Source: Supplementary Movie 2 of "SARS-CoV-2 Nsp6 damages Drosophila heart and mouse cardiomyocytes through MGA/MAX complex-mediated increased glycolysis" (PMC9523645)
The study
The authors express individual SARS-CoV-2 proteins in the Drosophila heart and examine heart structure, heart function and gene expression; they also test one protein, Nsp6, in mouse cardiomyocytes.

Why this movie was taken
It is a representative 15-second recording of the beating heart in an adult fly carrying UAS-SARS-CoV-2 Nsp6 driven by the heart-specific 4XHand-Gal4 driver, active from early embryonic stages (label in the frames: 4XHand>Nsp6-OE). Supplementary Movie 1 is the wild-type control. Single grey-scale panel, optical coherence tomography: no fluorescent marker, grey level reflects light returned by the tissue. By the methods, flies are 4-day-old females, immobilised on petroleum jelly with the dorsal side facing the OCT source, awake after brief CO2 anaesthesia, and recorded at the heart chamber in abdominal segment A2. No structures are labelled in the frames. No clock or scale bar is printed; frame interval not stated.

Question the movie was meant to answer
How does the heart of a fly expressing Nsp6 beat, in chamber size and rhythm, compared with a wild-type fly?

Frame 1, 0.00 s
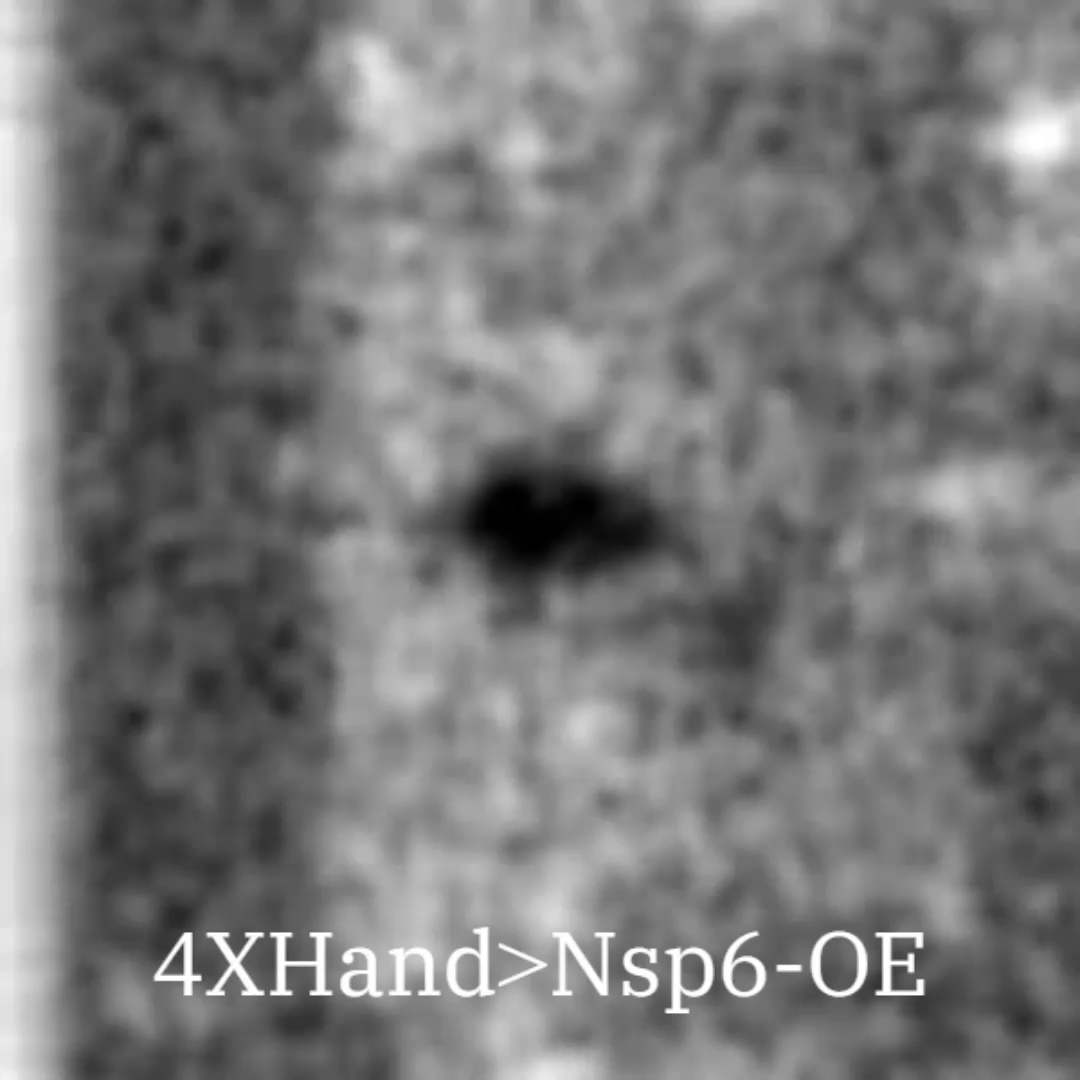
The adult fly heart is a muscular tube under the dorsal cuticle, and here one abdominal chamber (A2) is seen in optical section. Paired cardiomyocytes enclose a lumen of hemolymph, pericardial nephrocytes flank the tube, and alary muscles help suspend it. Contrast comes from light scattering: hemolymph returns little light, so the sharply dark, elongated pocket within the speckled tissue is most likely the lumen. The thin myocardial wall cannot be separated from surrounding tissue.

In flies generally, the beat is myogenic. Calcium entry and release from the sarcoplasmic reticulum activate the myofibrils, the wall squeezes inward and moves hemolymph through an open circulation; relaxation, with elastic recoil of the wall and its attachments, lets the chamber refill through valved ostia.

Here these cells have carried Nsp6, which in infected cells is a multi-pass protein of the endoplasmic reticulum that helps remodel its membranes, since the embryo. The movie tests whether such a heart still fills, squeezes and keeps time normally; the comparison needs the wild-type movie.

At this instant the chamber holds hemolymph and is at least partly open. One frame cannot tell whether it is relaxed, filling or emptying, and without a scale bar it cannot show whether the chamber is enlarged.

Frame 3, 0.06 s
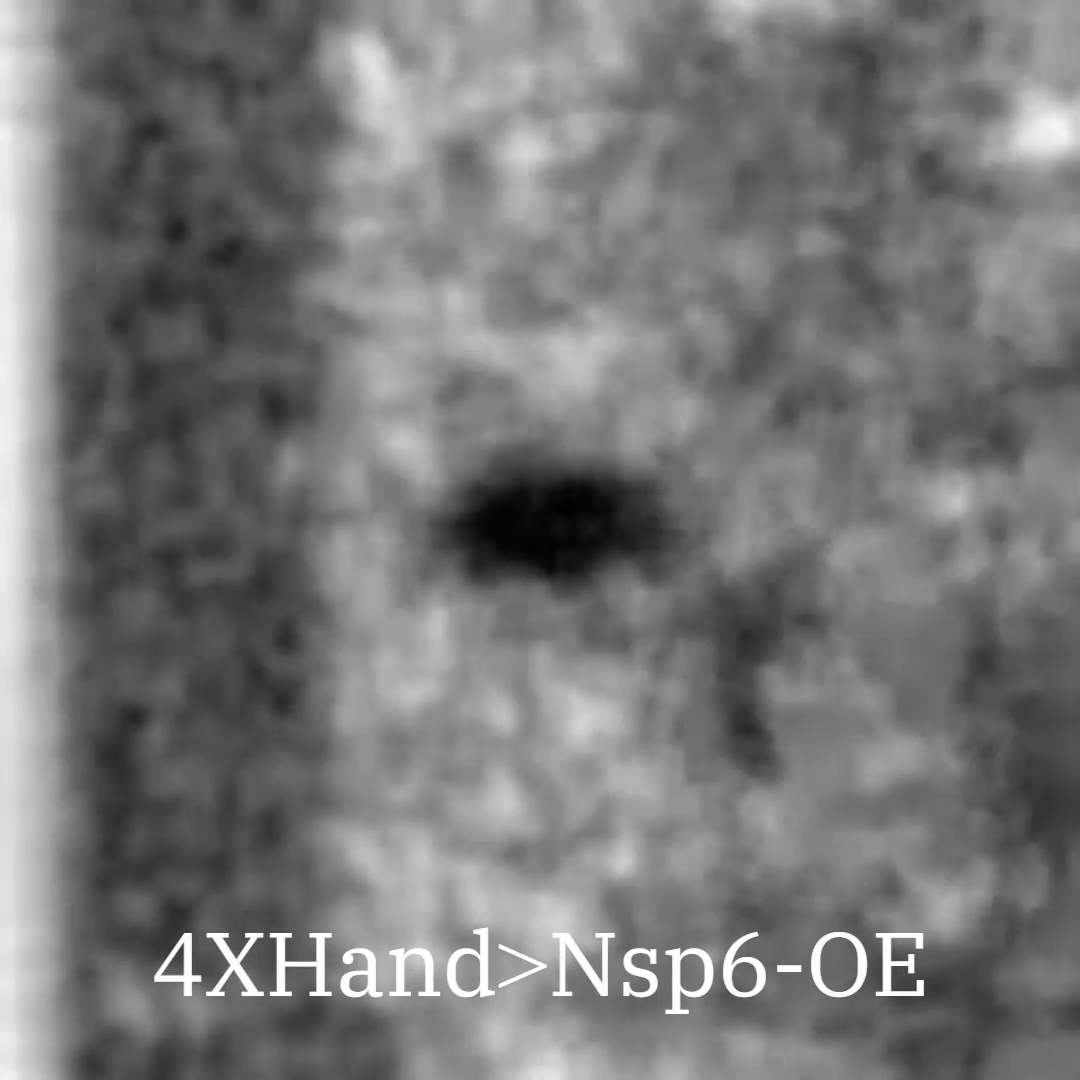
The chamber is open and relaxed, or nearly so, and is probably still filling. Over these frames the dark lumen keeps its place and becomes slightly larger, by roughly a twelfth in area, and more evenly dark, with no inward movement of the wall. The gain is small against a blurred border, so it suggests the end of filling or a pause between beats without proving either. If it is filling, cytosolic calcium in the cardiomyocytes is probably low, and recoil of the wall and its attachments is drawing hemolymph in.

Beside the lumen, a faint dark patch in the tissue lengthens into a narrow cleft, while tissue on the lumen's other side hardly moves. The whole fly has therefore probably not shifted. The cleft could be a hemolymph space opening as neighbouring organs move, though changing speckle and video compression could exaggerate it.

The interval is probably only part of a cardiac cycle, so beat strength and rhythm under Nsp6 cannot yet be judged.

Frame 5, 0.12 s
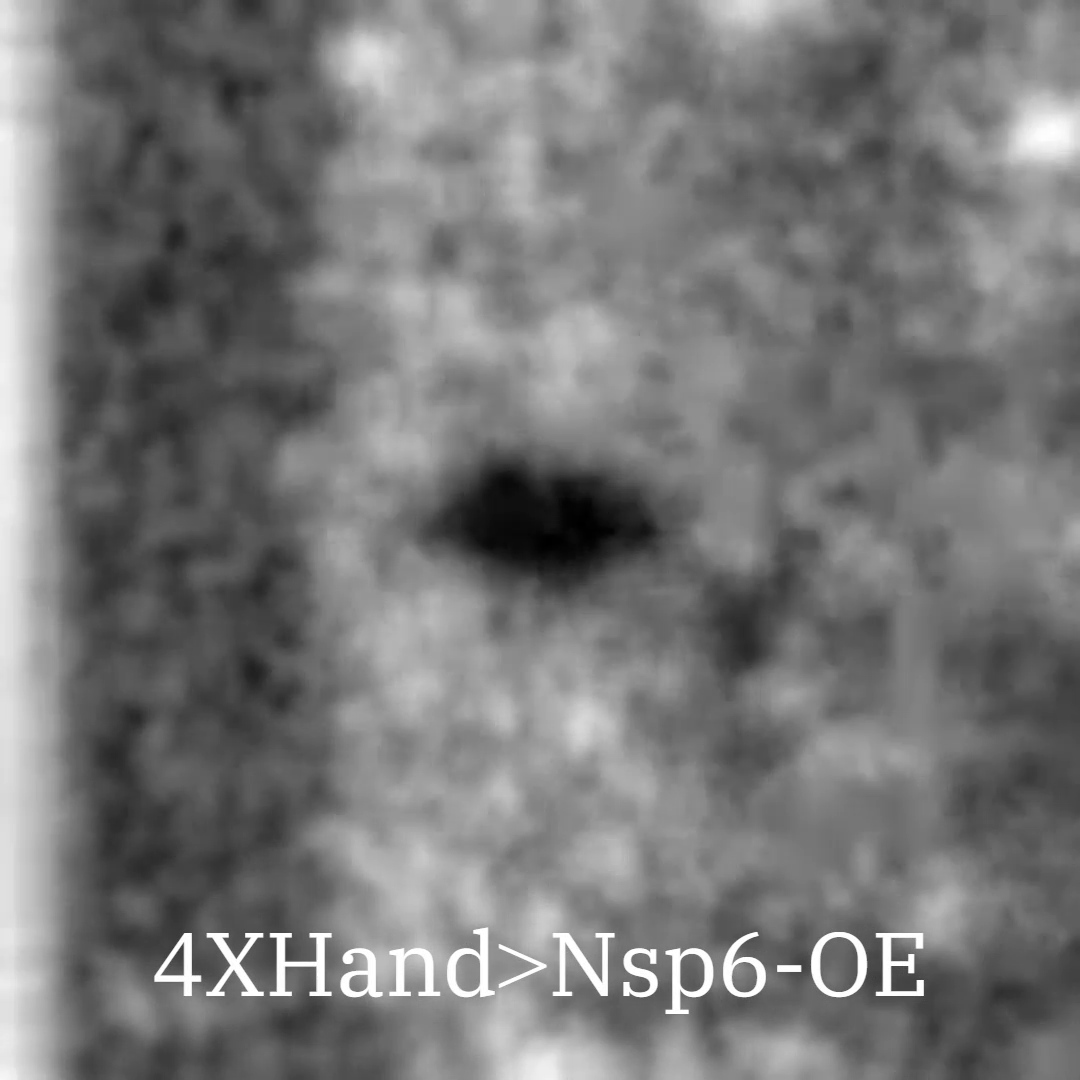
The heart chamber stays open, with no clear contraction visible, so its cardiomyocytes are probably still relaxed or only about to be activated. The lumen keeps about the same length and width. In the latter half of the interval its ends become more pointed and it sits very slightly nearer the body surface, with an area loss of only about a twentieth. That fits a small displacement or reshaping of a filled tube better than a squeeze. The first inward pull of the wall remains possible, but speckle texture changes across the tissue at the same moment, which makes the outline uncertain.

The neighbouring cleft loses its far end and becomes a short patch, so the earlier idea of a hemolymph space opening is weakened; passing organ movement or speckle could explain it.

The chamber has been seen open for only about 0.12 s, which is too short to indicate a slow or irregular rhythm under Nsp6.

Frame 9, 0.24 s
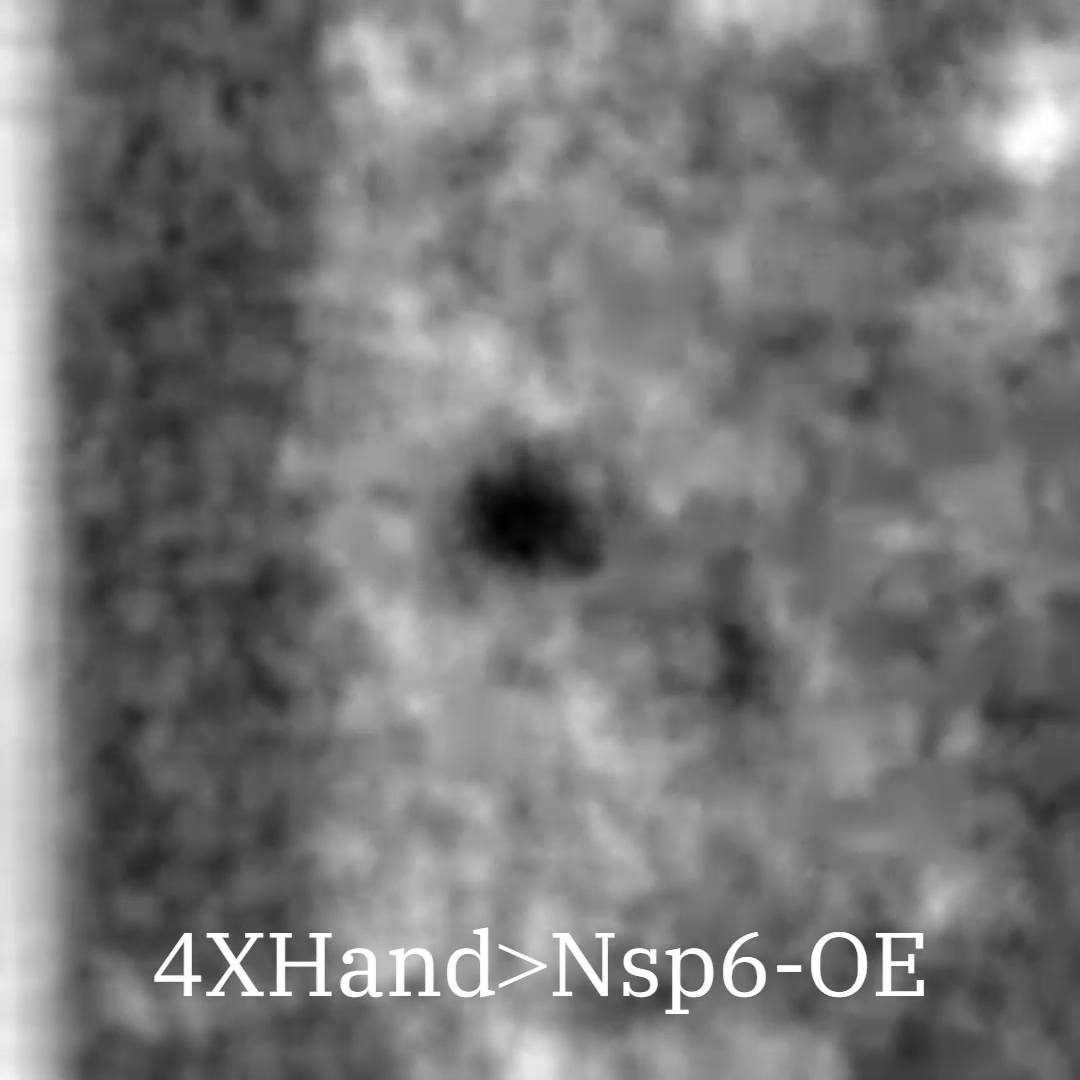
The heart has begun to contract: its cardiomyocytes are drawing the wall inward and the chamber is emptying. The first step is abrupt, with over a quarter of the lumen's area lost within about 0.03 s, and a slower squeeze follows. Overall the lumen loses about 40% of its length along the axis running inward from the cuticle. Its width across that axis falls by about a sixth at the outset and then holds. An elongated pocket therefore becomes a small, rounder one. Both ends move inward, the deeper one about twice as far, while the body surface stays still, so this is a squeeze rather than a shift of the fly.

Rising calcium has presumably activated the mostly circumferential myofibrils, which narrow the tube and push hemolymph along it. Unequal shortening may reflect how the wall is tethered, though part of the heart sliding out of the imaging plane could contribute.

So the Nsp6-expressing heart can still contract. The lumen has not closed, and whether it shrinks further will show how completely this beat empties it.

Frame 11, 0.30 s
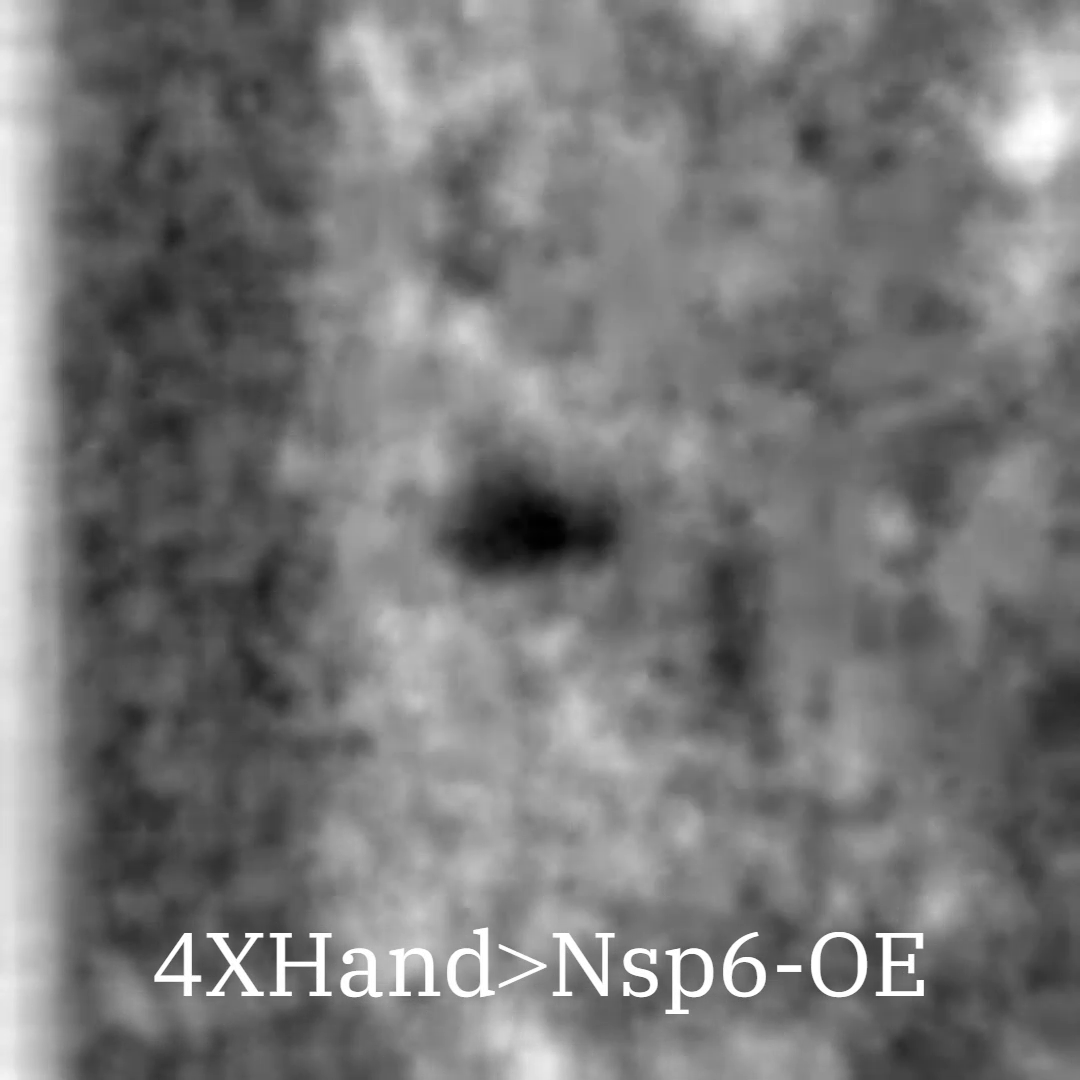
The heart reaches the smallest chamber size seen so far in this beat, then appears to begin relaxing. In the first half of the interval the cardiomyocytes finish their squeeze: the lumen narrows across the axis running inward from the cuticle, by roughly a quarter, and becomes less dark. By the end it is darker and somewhat longer along that axis at both ends, while still narrow, so the chamber is probably starting to refill. The reversal rests on one frame step and needs confirming.

Calcium is presumably being pumped back into the sarcoplasmic reticulum, letting the myofibrils release and the wall and its attachments recoil. The lumen never closes in the recorded frames, so some hemolymph remains after this contraction. Whether that residue is larger than normal under Nsp6 needs the wild-type movie.

The deeper cleft lengthens again around peak contraction and stays long as the lumen reopens. Hemolymph or organ movement could explain this, but its link to the beat is uncertain.

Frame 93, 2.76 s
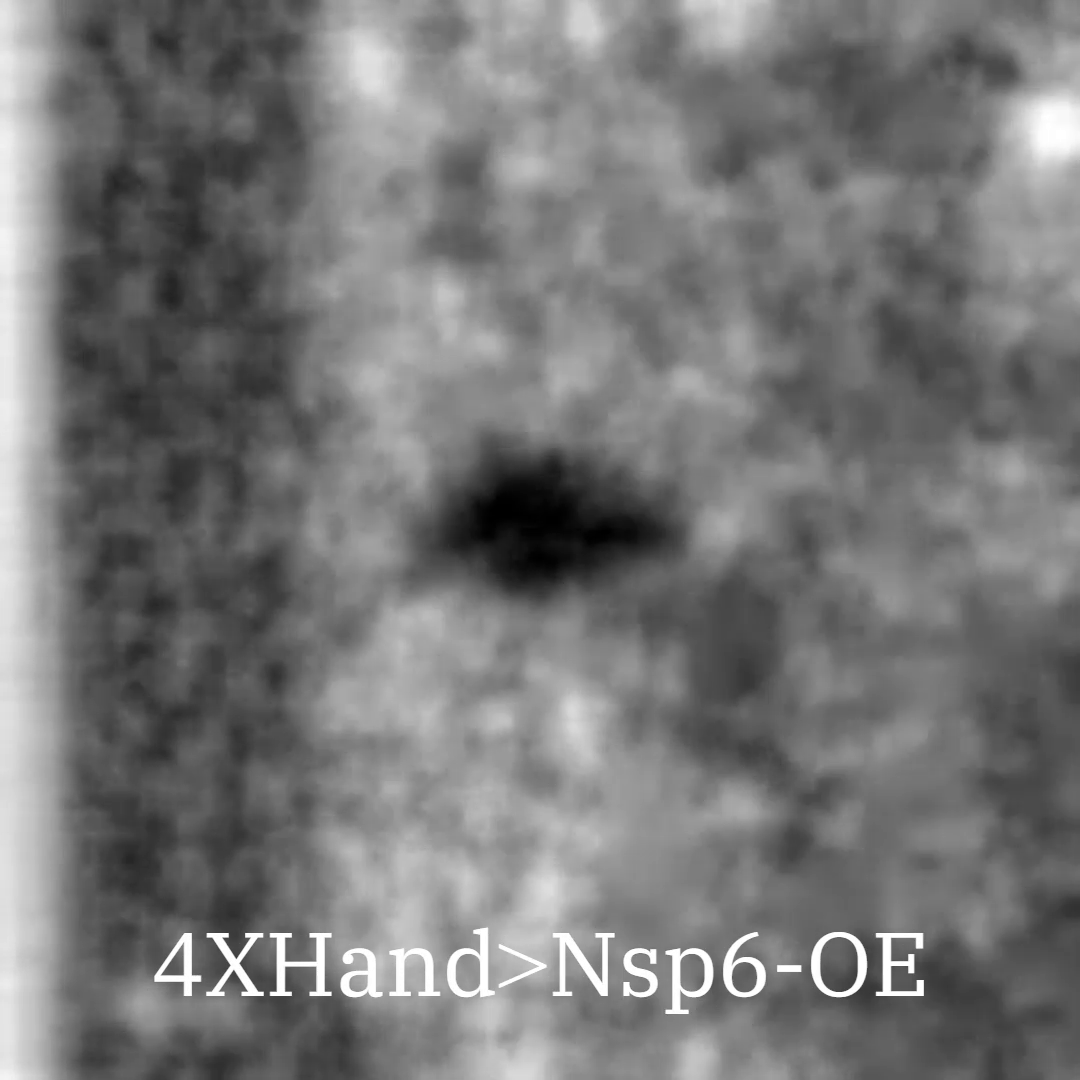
The heart is still beating, and the chamber has kept its working range: it goes from open to small and back to open in about 0.33 s. Across the 2.5 s since the last note, contractions follow one another every 0.27 to 0.39 s, close to three per second if the frame-derived times hold, with none skipped. In the latest beat the lumen falls to somewhat under half its length along the inward axis and loses over a third of its width, then refills over a similar time, which confirms the relaxation suspected at 0.30 s. Emptying is uneven, with a quick first shortening, little change, then a final squeeze. This may reflect the contraction wave crossing the plane, though blur could contribute.

A dark remnant is left at every contraction in this stretch, roughly a seventh to a quarter of the open area, so residual hemolymph is probably a repeated feature. The cardiomyocytes presumably cycle calcium each beat despite Nsp6, but whether this pumping is normal cannot be told without the wild-type fly.

The deeper cleft lengthens near peak contraction in this beat and becomes more diffuse as the chamber fills, but it does not do so consistently in the other beats, so a link to the heart cycle remains unproven.

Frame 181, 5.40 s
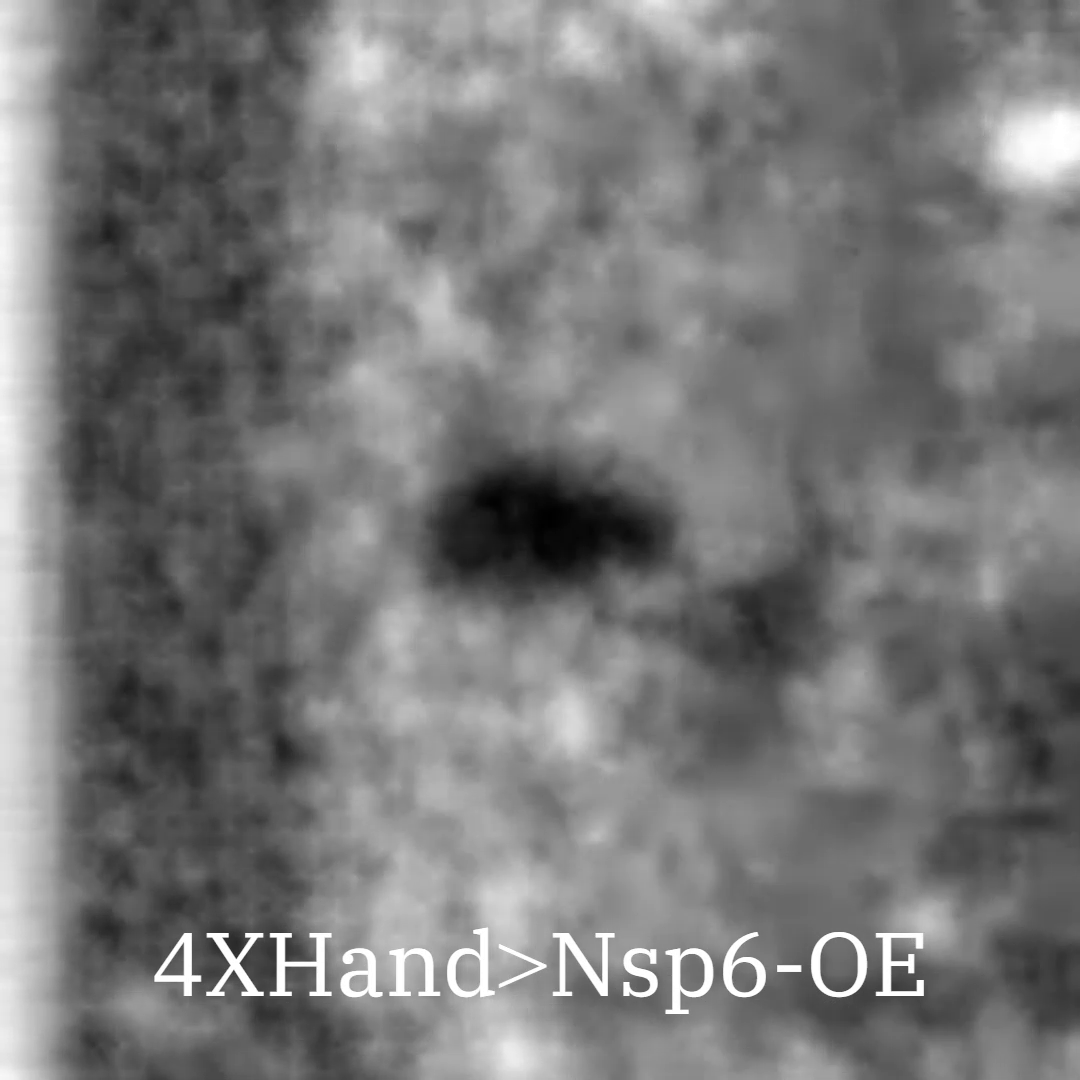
The heart keeps the same average pace, about three beats per second over these 2.6 s, but its beats are not all alike. Spacing between contractions ranges from 0.27 to 0.39 s, and the chamber stays open unusually long around 5.0 to 5.16 s, when the lumen reaches its largest size so far, about a tenth larger than at 2.76 s. There is no steady stretching leading up to it. A longer pause gives more time for filling, which could explain the larger lumen.

After that long opening the cardiomyocytes squeeze over about 0.15 s. The lumen loses about a third of its length along the inward axis and nearly half its width, then refills in about 0.12 s. This squeeze leaves about a third of the open area, clearly more than most beats in this stretch, and another contraction at 4.26 s leaves over 40%. Some contractions are therefore incomplete while their neighbours empty the chamber well, perhaps because activation is weaker or less synchronous in those beats. Refilling stays prompt, so calcium reuptake presumably keeps pace despite Nsp6.

The deeper cleft changes its outline from frame to frame without a consistent relation to the beat.

